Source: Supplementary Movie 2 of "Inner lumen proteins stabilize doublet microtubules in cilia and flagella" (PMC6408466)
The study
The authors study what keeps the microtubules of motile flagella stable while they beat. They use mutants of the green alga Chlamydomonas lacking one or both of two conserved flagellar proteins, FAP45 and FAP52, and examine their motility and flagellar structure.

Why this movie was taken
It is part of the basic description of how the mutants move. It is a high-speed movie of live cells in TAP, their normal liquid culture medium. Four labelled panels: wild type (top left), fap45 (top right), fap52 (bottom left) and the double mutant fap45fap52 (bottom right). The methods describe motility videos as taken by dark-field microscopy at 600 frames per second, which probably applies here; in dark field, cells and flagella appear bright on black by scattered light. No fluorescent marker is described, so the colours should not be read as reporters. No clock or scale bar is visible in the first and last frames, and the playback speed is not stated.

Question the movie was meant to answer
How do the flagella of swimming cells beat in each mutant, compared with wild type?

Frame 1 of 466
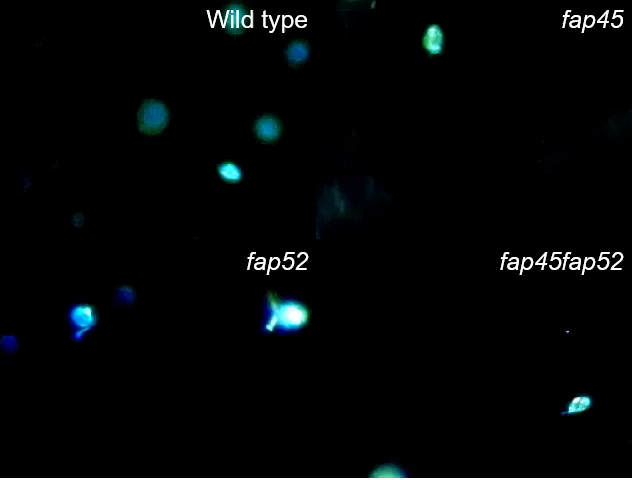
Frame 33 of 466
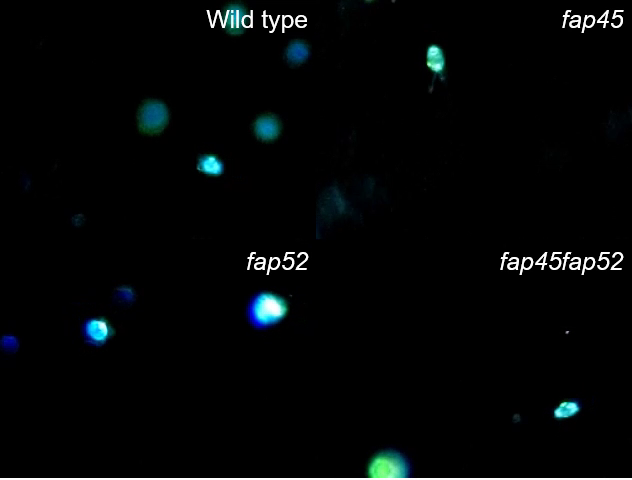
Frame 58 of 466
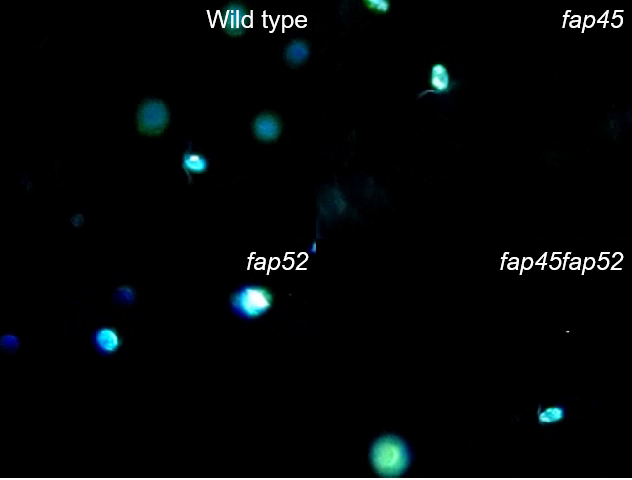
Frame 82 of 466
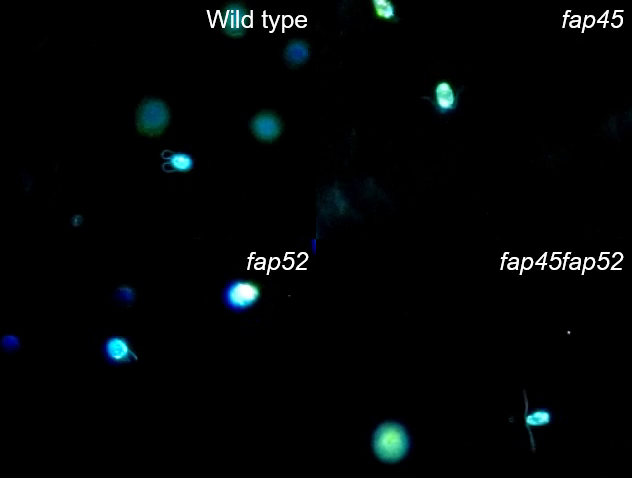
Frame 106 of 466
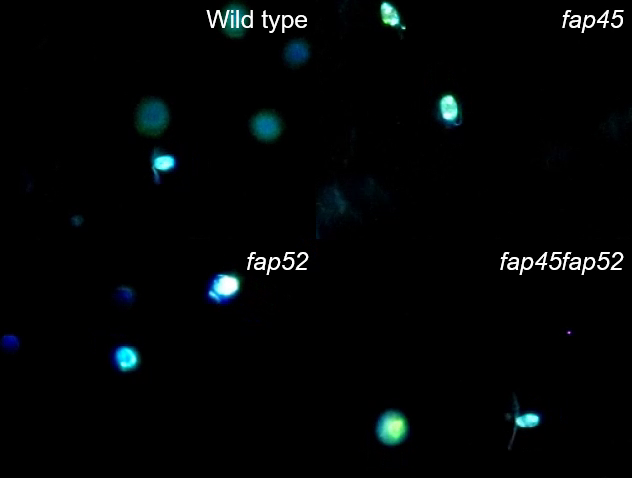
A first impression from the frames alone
Loss of both proteins lengthens the beat period by about a third, yet each beat carries the cell as far as in wild type. In the movie, lunge-to-lunge timing gives 12.5 and 12.9 frames per beat in the two double mutants. Wild type takes 9.6, fap52 9.5 and 9.9, and fap45 10.5 and 10.7. Full breaststrokes with loops, reach, spread and sweep are resolved in the double mutants, and advance per beat at matched phase is not reduced. At low Reynolds number, distance per cycle depends on stroke shape and not on rate, so a slower oscillator with an unchanged shape would look like this. The authors describe the beating as normal. The cause is a guess: less effective dynein action on a softer B-tubule, reduced inner-arm dynein b, strain background, temperature, or panels recorded or resampled at different rates.

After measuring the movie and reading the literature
Double mutant algae beat their flagella more slowly
Both filmed algal cells lacking FAP45 and FAP52 take about a third longer per flagellar beat than the one wild-type cell, a slowing the paper already plots; both also advance as far per beat, but whether that holds for the mutant in general is unsettled.

What could not be tested comes first. Advance per beat in many calibrated cells, waveform shape, a clock for each panel and gene rescue are all out of reach here, and the wild-type comparison is two mutant cells against one.

Chlamydomonas swims with a breaststroke: the body lunges forward on the power stroke and slips back on the recovery stroke, so body motion is a clean beat clock. I tracked seven swimmers, after dropping the frame duplicated every 91 frames in all panels, and timed them in two ways. The first reader's timing is right. Both double-mutant cells, at 12.40±0.33 and 12.86±0.17 frames per beat, are slower than all five others: wild type 9.48, fap52 9.83 and 9.46, fap45 10.57 and 10.39. At 600 frames per second this is about 47-48 Hz against 63 Hz.

Both cells also advance at least as far per beat as the wild-type cell: 6.84 and 7.09 px against 6.38, or 0.289 and 0.343 body lengths against 0.277. One fap45 cell reaches 6.88 px, so this is no feature of the double mutant. Its bodies are narrower and no panel has a scale bar. Full breaststrokes are visible, but I did not measure their shape.

The slow beat is not new. The paper states that the double mutant swims more slowly 'with a low beat frequency' and plots it for many cells in Fig. 1g. 'Appeared normal' follows that sentence and does not deny it. Agreement with that plot makes a different recording rate in one panel unlikely.

Whether advance per beat is preserved in general is unsettled. By eye in Fig. 1g, the typical wild-type cell covers about 2.5 µm per beat and the typical mutant about 2.0, while the fastest of both reach about 3.5. Movie 1 is too coarse in time to show beats. Its body-length speeds put the mutant at 0.79-0.82 of wild type, which would fit an unchanged advance, but at 0.68-0.73 of fap52 and 0.64-0.70 of fap45, which would not. Its wild type is slower than the single mutants, unlike Fig. 1e-f, so I do not rely on it. In ficoll most mutant cells stop and their tracks are short, another condition but a sign that the flagella are not simply slow.

I conclude that the slow beat is real and already published (about 95%). Preserved advance is seen in two of two mutant cells and probably not typical (about 65%). The cause, whether softer B-tubules, loss of dynein b or strain background, is untested. Many calibrated cells, per-cell values behind Fig. 1g and a rescued double mutant would settle it.

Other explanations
1. Panels recorded or resampled at different rates (about 3%): no extra duplicates in the double-mutant panel, shared duplicates otherwise, frequencies agree with Fig. 1g. Against exclusion: no clock in the movie.
2. Panel magnification or smaller mutant bodies producing the equal advance (about 20%): no scale bar; sharp-frame bodies are 13.5 px wide in both doubles against 17 in WT. Against: in body lengths the doubles are still not below WT, though a smaller body could itself be carried further (inference).
3. Shape-preserving slower oscillator throughout the mutant population (about 20-25%): for, the two cells, the upper edge of Fig. 1g, Movie 1 against WT; against, the centre of Fig. 1g, Movie 1 against the single mutants, and failure in ficoll (67 of 78 cells stopped).
4. Strain background, temperature or session: cannot be tested here. The review file says single-mutant rescues swam normally but the phenotypes were too subtle to be decisive; I found no double-mutant rescue.

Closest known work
PMC6408466 (opened) is nearest: same strains, same lowered frequency, in many cells. What is left as new is only the advance per beat in 2 cells, which the paper does not state and whose plot, read by eye, suggests is lower in the typical cell. PMC11244163 (opened, passages): glycylation mutant; cites an earlier ttll3 strain (Viar 2023, not opened) with lower beat frequency yet higher speed, so separation of rate and speed is a known kind of result; different gene. PMC7606486 (opened, passages): CFAP45 deficiency in human and mouse; respiratory beat frequency in the normal range, sperm waveform abnormal, planarian knockdown impaired only in viscous medium; different organisms, no double mutant. PMC10460401 (opened, passages): trypanosome FAP106 knockdown reduces FAP45 and motility; no per-beat measure in the passages read.

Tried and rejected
Movie 1 as a population test: run three ways and not decisive. Raw medians in a check (px/frame): WT 1.85, fap45 2.24, fap52 2.14, double 1.53-1.54. In body lengths per frame at two thresholds: WT 0.223/0.276, fap45 0.275/0.325, fap52 0.260/0.309, double 0.177/0.226. WT is slower than the single mutants, opposite to Fig. 1e-f, so crowding, focus or scale biases it; counts are tracks, not cells, and the straight-track filter drops poor swimmers. Movie 3 (32 mover tracks) has no control; Movie 4 gave 48 WT and 1 double-mutant mover tracks, which agrees with the paper's ficoll result but says nothing about rate in TAP. Panel-specific duplicate frames as the cause: none in the double-mutant panel before the tail; fap45 has one low-change frame, 7. Forward-phase-only slowing in fap45 rests on one WT cell and is not claimed. Fig. 1g could not be digitised in code; its values are by eye.

